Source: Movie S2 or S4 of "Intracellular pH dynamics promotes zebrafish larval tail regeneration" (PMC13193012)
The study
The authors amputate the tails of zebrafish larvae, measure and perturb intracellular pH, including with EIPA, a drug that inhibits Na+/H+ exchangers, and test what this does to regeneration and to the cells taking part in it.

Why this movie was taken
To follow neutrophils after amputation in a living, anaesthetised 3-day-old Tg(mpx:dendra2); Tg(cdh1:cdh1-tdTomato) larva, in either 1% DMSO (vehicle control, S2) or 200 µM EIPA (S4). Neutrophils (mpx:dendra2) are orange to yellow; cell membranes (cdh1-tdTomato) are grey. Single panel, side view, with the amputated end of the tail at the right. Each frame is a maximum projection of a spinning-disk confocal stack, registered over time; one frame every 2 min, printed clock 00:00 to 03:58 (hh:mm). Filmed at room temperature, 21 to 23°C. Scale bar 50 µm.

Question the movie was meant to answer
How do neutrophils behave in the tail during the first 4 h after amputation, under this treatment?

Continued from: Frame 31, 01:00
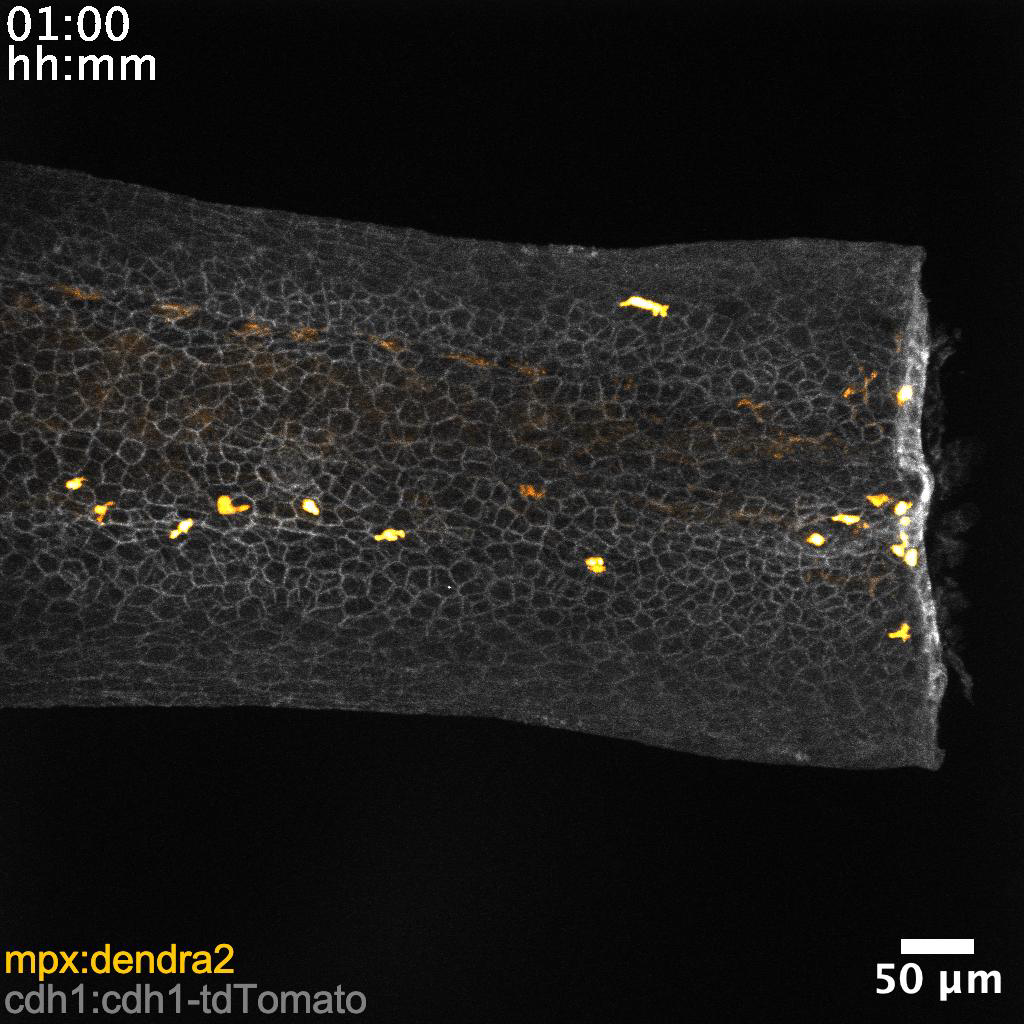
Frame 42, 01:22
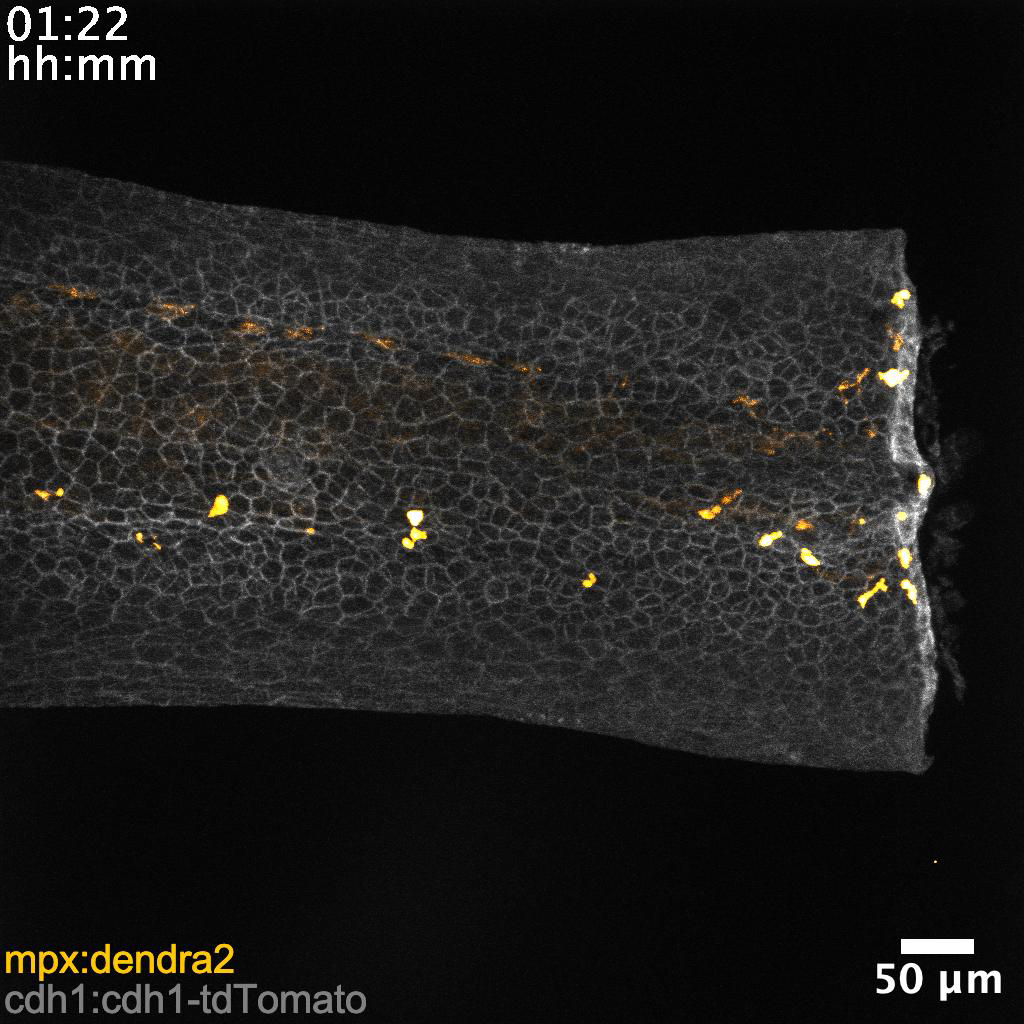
Neutrophils are redistributing along the wound rather than staying focused at one spot. The ventral patroller rejoins the central group, which is tight at 01:08, but the cells scatter by 01:12. About five now sit on the edge, spread over some 200 µm, with others just behind, so clustering is reversible. Only the small round body in the middle of the old cluster stays in place, so it does not by itself hold a group. One cell enters the axial bulge by 01:04 and stays, perhaps held by local damage cues. The dorsal edge cell goes about 50 µm inland, returns by 01:14 and patrols dorsally, so leaving the edge need not mean reverse migration.

Recruitment continues: the dorsal neutrophil runs about 110 µm in 8 min, slows near the cut and probably reaches it by 01:22. A ventral file cell advances about 110 µm, while the cell that separates from it stays put. Another probably leaves the wound area and meets an incoming cell. Some 330 µm behind the cut a compact neutrophil appears abruptly at 01:20 beside a resident one and touches it. At the rear, one cell advances about 60 µm but most progress little.

The epidermal edge lengthens about 4% and its dorsal corner draws back, supporting continued relaxation, though tilt could contribute.

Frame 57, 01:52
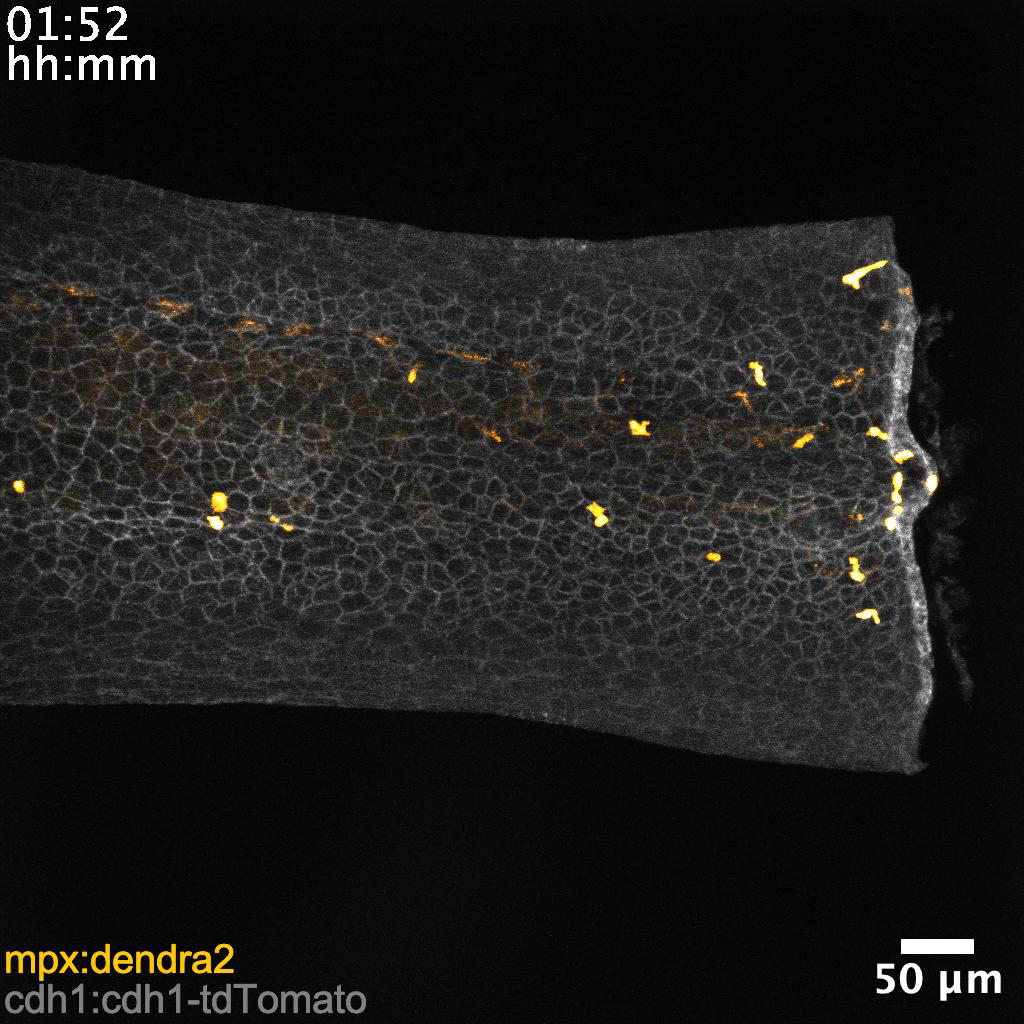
Neutrophils refocus on the axial bulge, so the earlier scatter was a phase of patrolling rather than dispersal. From 01:28 to 01:42 cells from the ventral edge and file gather at and just behind it. By 01:52 about seven line its base and tip, while two sit 35-50 µm inland on the ventral side. Damage cues from severed axial tissue, neutrophil-to-neutrophil signals or both could hold them there.

Others leave. The two dorsal edge cells climb to the fin corner and meet by 01:36; one stays and stretches toward the edge, while the other probably retreats to about 100 µm inland. From 01:42 a cell beside the dorsal base of the bulge runs about 140 µm inland in 10 min. Another, last near the incoming file, travels roughly 180 µm away in 24 min. Both resemble reverse migration, though whether the second had reached the wound is unclear.

Recruitment continues: one of the touching mid-tail pair advances about 125 µm before slowing, while the stationary ventral cell restarts after 01:32, gaining some 85 µm. The other member turns dorsally as a smooth, straight rod, moving about 100 µm from the axis before fading at 01:40. That shape suggests confinement, perhaps in an intersegmental vessel. Farther back, one neutrophil stays put.

The epidermal edge barely lengthens and shows no clear closure.

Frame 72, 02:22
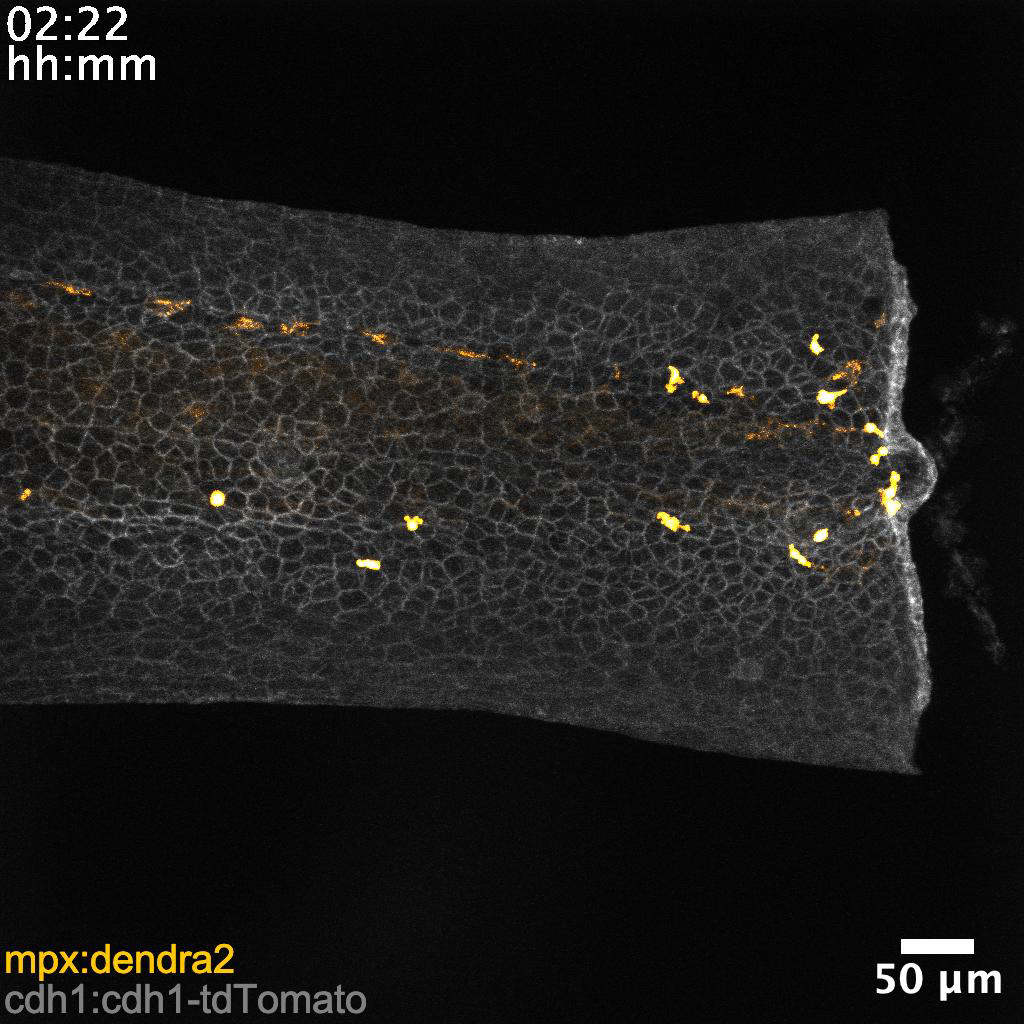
The wound now retains fewer neutrophils, and the axial bulge is no longer holding them. Two mpx:dendra2 cells still sit inside it at 02:08, but none do by 02:16. By 02:22 only about four or five remain at its base, so the earlier focus there was temporary. Meanwhile the bulge becomes a smooth, cdh1-tdTomato-lined knob. After tail excision, notochord cells are squeezed out of their sheath to form a bead on the stump (PMC6167316), so this is probably such a bead under epidermis. Covering it may reduce local cues, though the link is untested.

Patrolling continues. One cell climbs about 110 µm along the dorsal edge in 10 min and meets the corner cell as it returns from inland; by 02:22 that pair has probably left the edge, standing 50-60 µm behind it. Ventrally, two cells join the edge by 02:02, and at least one probably leaves later.

Farther inland, a dorsal neutrophil retreats about 85 µm, reverses after 02:08 and runs some 95 µm woundward to meet another. Such retreats are not necessarily lasting reverse migration. A rod-shaped cell, probably the one that faded earlier, retraces the same dorsoventral line back to the ventral axis by 02:00, fitting a confined path. At the rear, one rounded cell stays put while its partner leaves, probably advancing with another neutrophil.

The epidermal edge barely lengthens, so relaxation has nearly stopped.

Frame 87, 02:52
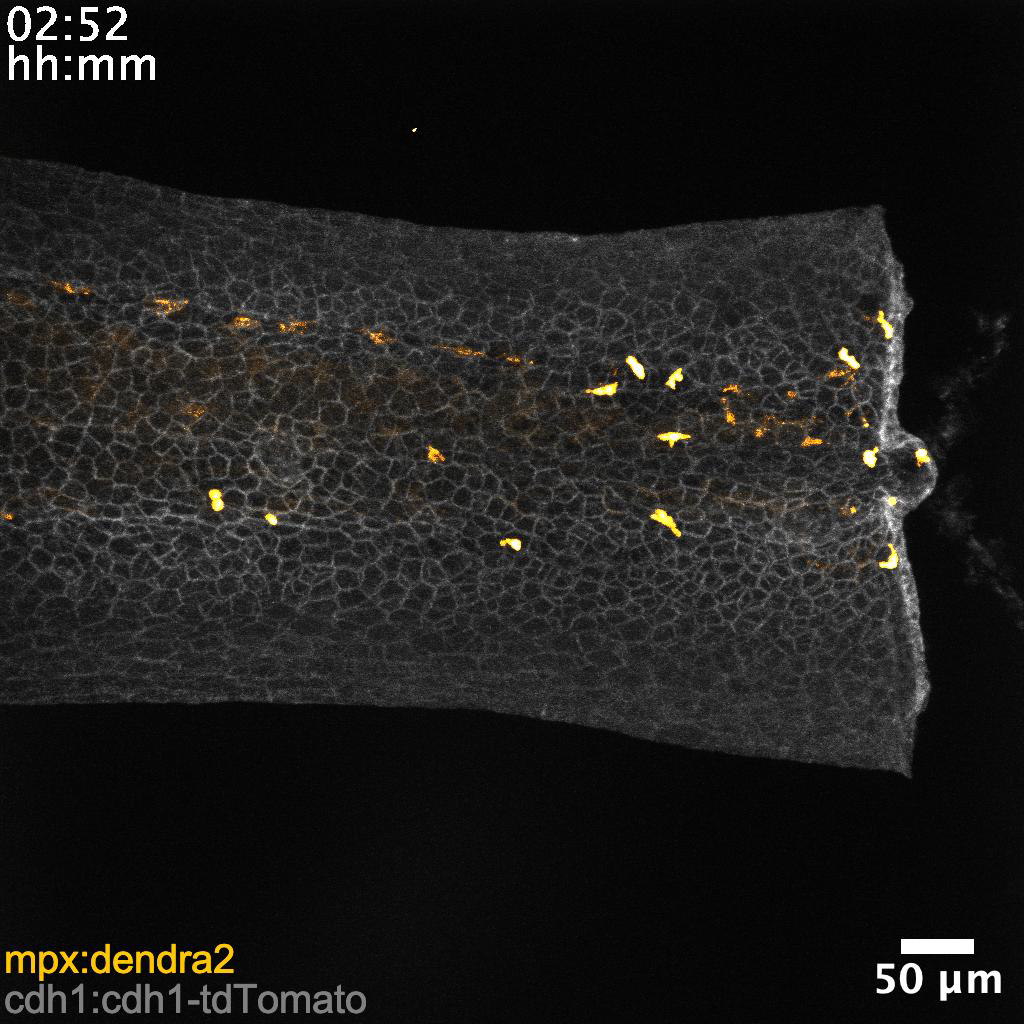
Neutrophils regroup at the wound, then disperse again, with inland departures now prominent. By 02:32 about five or six gather around the base of the axial bulge; by 02:48 the group has broken up. One enters the bulge and reaches its tip, so the earlier emptying did not mean it had lost its attraction. Another runs about 110 µm inland along the axis in 10 min, while others spread along the dorsal and ventral edge. One settles beside the dorsal base from about 02:42. Only about five remain at or near the cut.

The dorsal pair leaves and meets a third cell already inland around 02:34. Two emerge by 02:38 and end some 110-125 µm from where the pair began; which of the three these are is unsure. This resembles reverse migration, perhaps through fading cues or desensitisation. Of the cells farther inland, one retreats about 170 µm, but another retreats, then turns and runs some 55 µm woundward. One elongated ventral cell stays put, so polarised shape need not mean travel.

At the rear, one cell advances about 65 µm as its neighbour retreats about 50 µm. The stationary round cell becomes two-lobed after 02:46 while its area nearly doubles, so a second cell sliding into view beside it fits better than division. The epidermis shows no clear closure.

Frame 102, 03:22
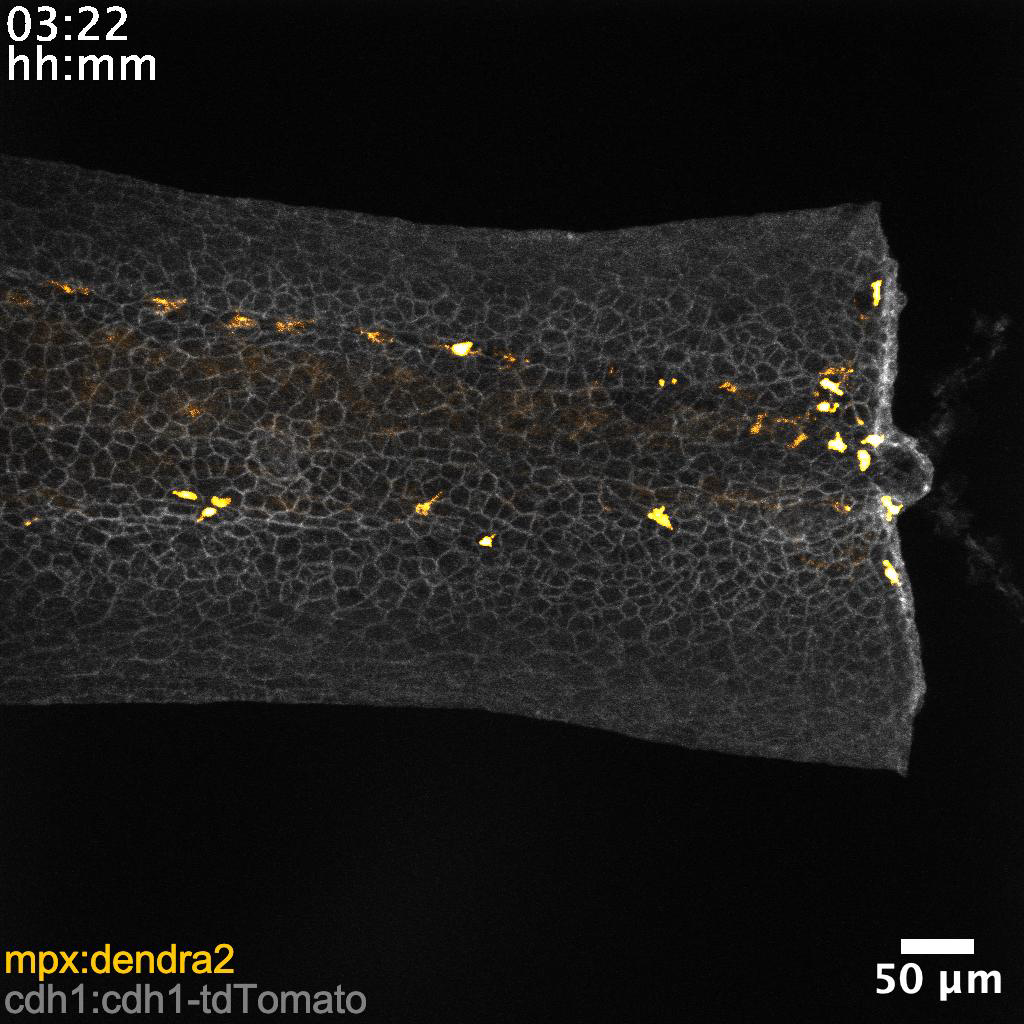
Neutrophils return to the wound, partly reversing the earlier dispersal: about eight now lie within 50 µm of the cut, up from five or six. The four cells grouped inland dorsally meet different fates. Two run about 100 µm woundward on separate paths, come into contact from 03:10, and join others dorsal to the bulge. At least part of what looked like reverse migration was therefore temporary. One retreats another 100 µm or more. The fourth rounds up by 03:02, stays fixed, and by 03:22 leaves only two small mpx:dendra2 fragments, suggesting apoptosis, though movement out of the imaged depth is possible.

Patrolling persists, but not in every cell. The dorsal edge pair climbs to the corner before at least one turns back. The ventral edge cell probably goes some 65 µm inland and returns. The bulge empties again as its occupant moves to the base, while the cell at its dorsal base barely moves.

At the rear, three bodies replace the two-lobed cell and its neighbour, compatible with separation or a newcomer. On the ventral axis one compact cell jumps nearly 60 µm in 2 min and another shows at 03:18 only; both are faster than these neutrophils crawl, so blood flow may carry them. The elongated ventral cell still stays put, and the epidermal edge does not visibly close.

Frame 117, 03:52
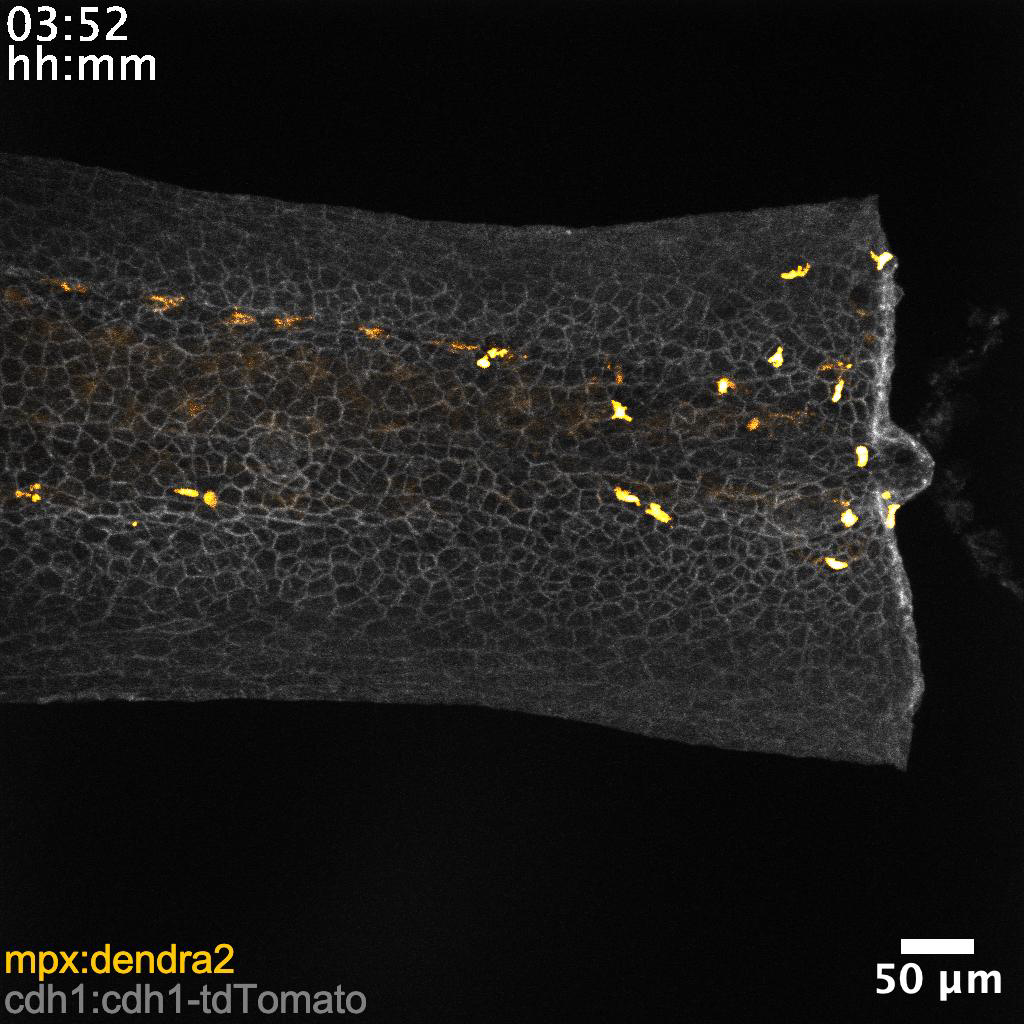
Neutrophils disperse from the wound again, so the last regrouping was as temporary as those before it: about six remain within 50 µm of the cut, down from eight. Two or more dorsal cells move inland from about 03:24. After 03:36 one at the bulge base runs about 165 µm along the axis in 16 min, resembling reverse migration, while the neighbour it leaves there stays fixed. Its motility is intact, so fading retention cues or desensitisation probably explain this better than failing motors.

A compact neutrophil occupies the site of the mpx:dendra2 fragments from 03:28. It meets an inland-moving cell at 03:38, and both bodies then move woundward. My apoptosis suggestion is therefore weaker: the cell may have been partly hidden, though a newcomer is possible.

Patrolling persists. The ventral edge cell probably travels some 70 µm ventrally, then returns past its start. Dorsally, one cell goes about 75 µm inland as another climbs to replace it. A ventral follower advances about 95 µm to the elongated stationary cell, which does not restart despite contact or near-contact. A separate compact cell shows on the ventral axis at 03:28 and is gone 2 min later, perhaps carried by blood flow. The epidermis still shows no closure.

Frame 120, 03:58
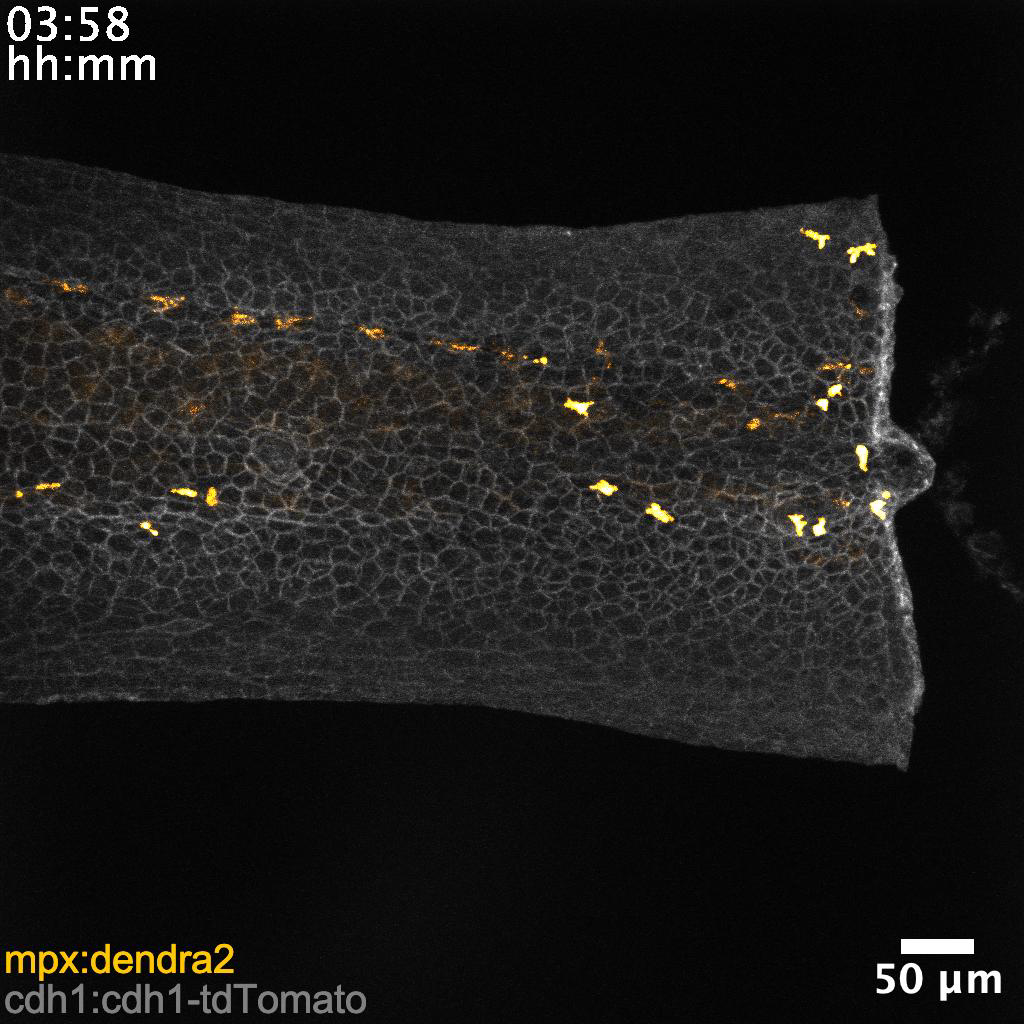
Neutrophil traffic at the wound ends in balance: departures and returns roughly cancel, leaving about six or seven cells within 50 µm of the cut. Ventrally, two edge-zone cells move 20-35 µm inland and meet by 03:56. Dorsally, one cell advances about 45 µm woundward to join another, while a second nears the corner as its occupant backs off about 15 µm. Two bodies do not join this traffic: the cell at the dorsal base of the bulge, in place for over an hour, and the small round body at its ventral base, which has kept its place at the edge all along. A few cells are thus held, or no longer able to move, while most patrol.

The axial runner gains another 30 µm inland, now more slowly, strengthening the case for reverse migration. A second axial neutrophil shrinks and fades by 03:58, probably moving out of the imaged depth. The ventral follower retreats about 15 µm, so contact neither restarts the stationary cell nor holds its visitor.

After four hours, most neutrophils still crawl and switch direction, suggesting that shifting local cues, rather than lost motility, govern their retention. This larva alone cannot show whether EIPA was present. The epidermis has not visibly closed.

